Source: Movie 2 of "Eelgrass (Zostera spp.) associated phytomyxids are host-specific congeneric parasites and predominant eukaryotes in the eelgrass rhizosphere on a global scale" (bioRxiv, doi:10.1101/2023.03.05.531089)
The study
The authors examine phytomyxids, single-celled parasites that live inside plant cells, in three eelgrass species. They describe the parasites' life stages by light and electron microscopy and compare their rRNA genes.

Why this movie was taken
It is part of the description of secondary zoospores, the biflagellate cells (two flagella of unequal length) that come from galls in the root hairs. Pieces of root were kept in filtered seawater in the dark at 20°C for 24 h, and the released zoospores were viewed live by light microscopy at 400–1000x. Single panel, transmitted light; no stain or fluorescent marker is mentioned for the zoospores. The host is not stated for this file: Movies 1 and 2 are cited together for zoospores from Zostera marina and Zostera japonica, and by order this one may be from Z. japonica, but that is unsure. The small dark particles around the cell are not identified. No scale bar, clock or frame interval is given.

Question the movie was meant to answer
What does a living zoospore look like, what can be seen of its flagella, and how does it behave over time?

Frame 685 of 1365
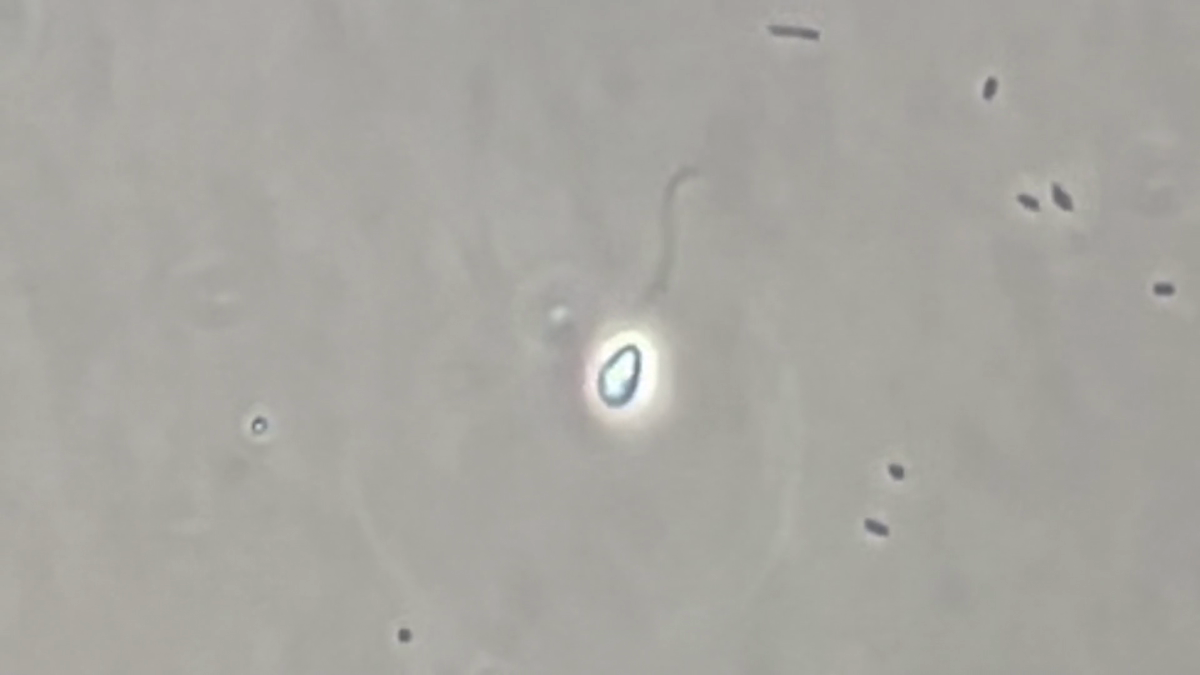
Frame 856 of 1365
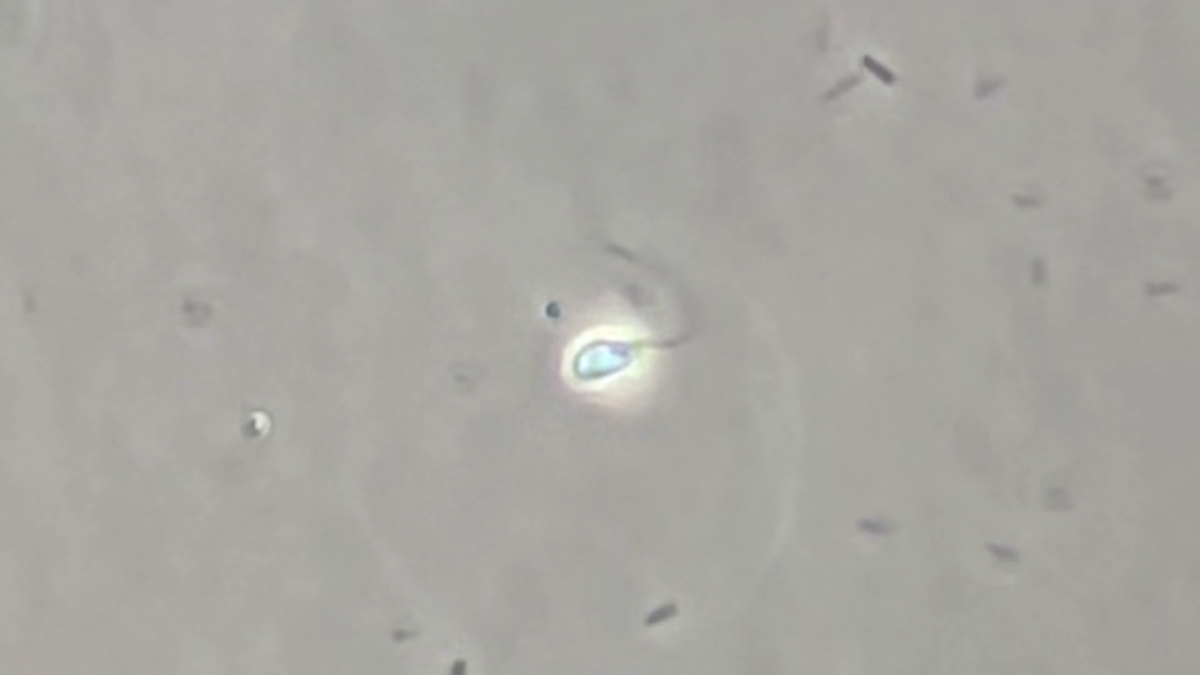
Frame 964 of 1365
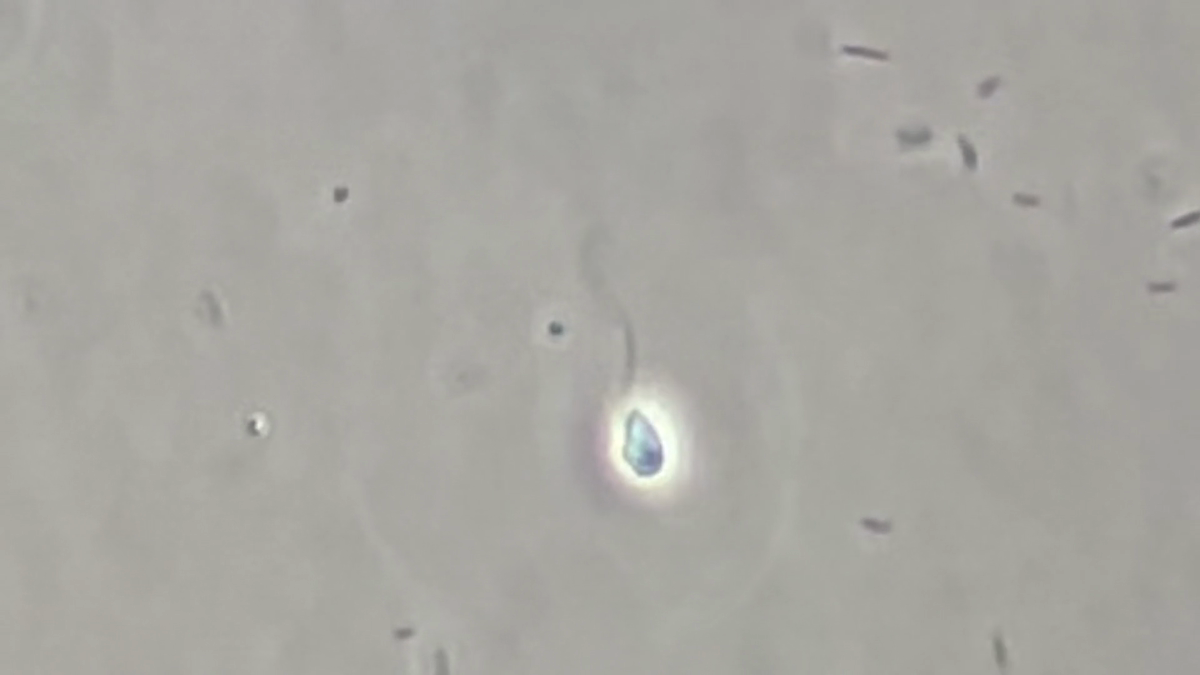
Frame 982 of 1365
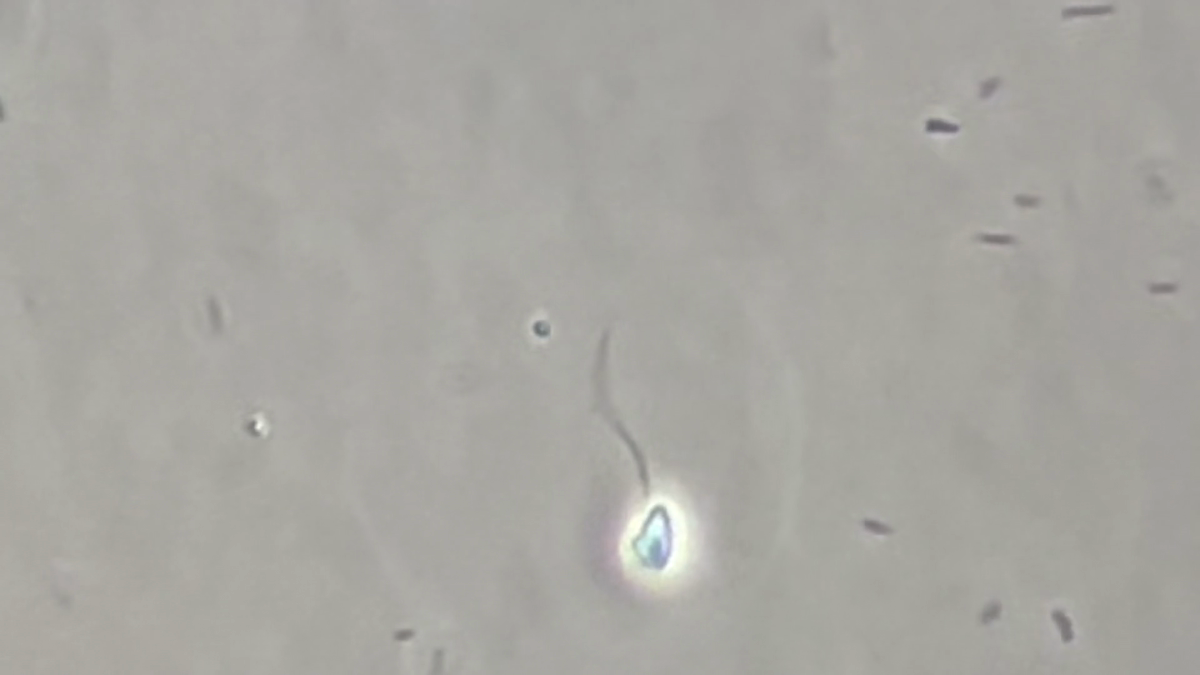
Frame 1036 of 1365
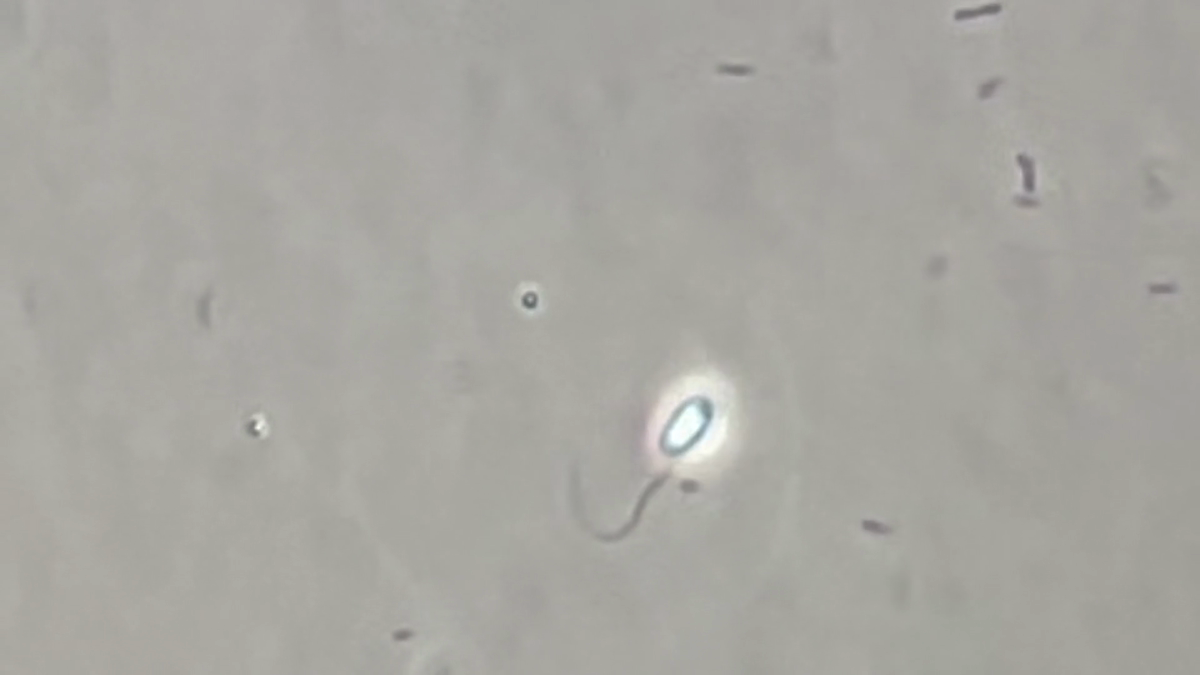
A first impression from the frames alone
A particle beside the pivoting zoospore comes loose shortly before the cell starts to travel. Seen: in sampled frames from about 78 to 685 the particle holds the same place to within about its own width, while the zoospore pivots within roughly two body lengths of it. By 701 it has shifted, by 740 it has shifted further, and it wanders for the rest of the movie while several rods elsewhere keep their places. The shift comes before the strong refocus near 779, so that refocus cannot explain it. The zoospore begins its net departure only after this, with clear displacement by 964. Inference: cell and particle may have shared a sticky patch, mucus strand or other weak tether, perhaps loosened by repeated flagellar bursts. The change from pivoting to running could then be a mechanical release and not a change of motor state. The delay between the two events and the single example leave coincidence quite possible. The notes treated the particle only as a bystander.

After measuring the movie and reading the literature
Nearby speck's release did not immediately free zoospore
In one movie, a bacterium-sized speck beside a pivoting eelgrass-parasite zoospore really does come unstuck abruptly, but the zoospore stays in place for about 260 more frames, so a shared tether is unlikely though not excluded.

Limits first: this is one particle, one zoospore, one release and one departure. The tests that would settle it (many held zoospores, beat frequency at departure, treated glass) cannot be run on these files.

What is seen. A zoospore of an eelgrass parasite turns about in one place for two thirds of the movie and then swims off. A bacterium-sized particle beside it holds its place to within about 2.5 pixels from frame 295 to 697, with jitter like that of another stuck particle. Between 697 and 700 it jumps 16 pixels while the stuck rods show no focus change. It comes back to within 4 pixels of its old site at 715-718, then leaves for good. The zoospore departs at 958-961, about 260 frames after the first jump. The first reader's order of events is therefore right.

What is not supported is a shared tether. If losing the particle had freed the cell, the cell should have moved more. Instead the 126 frames after release are among its quietest (rms radius 7.6 pixels; earlier windows 5.9-19.7). While the particle was fixed, the cell drifted tens of pixels relative to it and their steps did not correlate (0.04 and -0.09). Larger cell steps earlier left the particle in place, and another small particle in the same movie shifts with the cell more than 300 pixels away.

Some measurements go the other way. After release, cell and particle steps correlate (0.39 at 790-955, 0.24 at 960-1100), mostly through the largest cell steps. Flow from strong strokes moving a loose particle would explain this, but so would a remaining strand. The cell's excursions also grow in the last window before it leaves (22.9 pixels), as if its own hold were loosening.

Movie 1 is the only comparable movie. Its particle is loose at 1-45, held at 46-140, loose at 141-320 and held after 370, and the zoospore never departs: 0 of 1. But that zoospore's steps, about 0.5 pixel, are near tracking noise, so it is a weak control.

The preprint text and its one zoospore figure do not report attachment, swimming or this particle. Sperm that pivot on a loose tether and then detach are known (PMC4354980).

Conclusion: a real but probably incidental event. A shared tether is about 10% likely. Whether the zoospore's run began with a change in its flagella or the loss of its own hold is untested.

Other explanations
1. Shared sticky patch or strand whose failure let the cell go (about 10%). For: the order; particle and cell both lie away from the plane of the stuck rods; step correlation after release and growing excursions before departure; SEM of one Z. japonica zoospore shows fine threads around it and rods touching it (Fig. 2B), possibly drying residue. Against: tests (a) and (b); 260-frame delay.
2. The cell had its own hold, unrelated to the particle, which failed near 958 (about 35%, compatible with the best explanation). For: long stay in one place, then a sustained run; excursions grow beforehand. Against: a single-anchor fit barely helped (rms 17.0 to 16.8 px at 283-696; 19.1 to 16.4 at 450-600), with only 226 of 455 outlines usable, so weak either way.
3. What freed the particle: stroke of the cell, passing bacterium, or chance (compatible; undecided). For: the body swings about 40 degrees over 697-706 and a dark smear lies under the particle at 700-703. Against: the 19 px body displacement over 697-706 is matched by 10% of windows, and larger steps did nothing.
4. Refocus or camera shift (under 3%): rods steady at 697-748.
5. Compression holding a faint spot still (about 5% for part of the hold): it stays put through the refocus at 250-285.

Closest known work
Nearest opened: PMC4354980 (passages): mouse sperm loosely tethered to the chamber pivot, then spontaneously detach and swim off with little or no change in beat. Same: hold, then run. Differs: sperm; beat measured; no bystander particle. What is left as new here is only that one phytomyxid zoospore shows a hold followed by a run, with cause unknown.
PMC8921600 (opened in passages): Spongospora subterranea zoospores in phase contrast; helical swimming, and calcium blockers alter swimming and root attachment. The passages seen do not describe a hold-then-run switch.
Abstracts only, not opened: PMC5491521 (bacteria on surfaces held by reversible tethers); PMC9068220 and PMC11554144 (Phytophthora swimming). A search for eelgrass phytomyxid zoospores found nothing closer.

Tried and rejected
- First particle tracker (dark-or-bright extremum) locked on the dark rim before about 620; replaced by a bright-only tracker for 295-740, which fails after 740. Step correlations for 295-600 and anything before 620 use the first tracker and are noisier, so they could miss a weak link.
- Single-anchor fit: inconclusive.
- Cell brightness as a depth gauge: 190-233 at constant rod contrast, no clean step at release.
- Position correlations after 960 (up to 0.96) reflect shared trends while travelling; not used.
- My first reading of Movie 1 (held, then loose at about 145, then held) was too simple: the particle also moves at 1-45.
- Movie 1 first reference tracker started on the wrong object; redone with one stuck reference.
- No diffusion constant: no scale or frame interval.

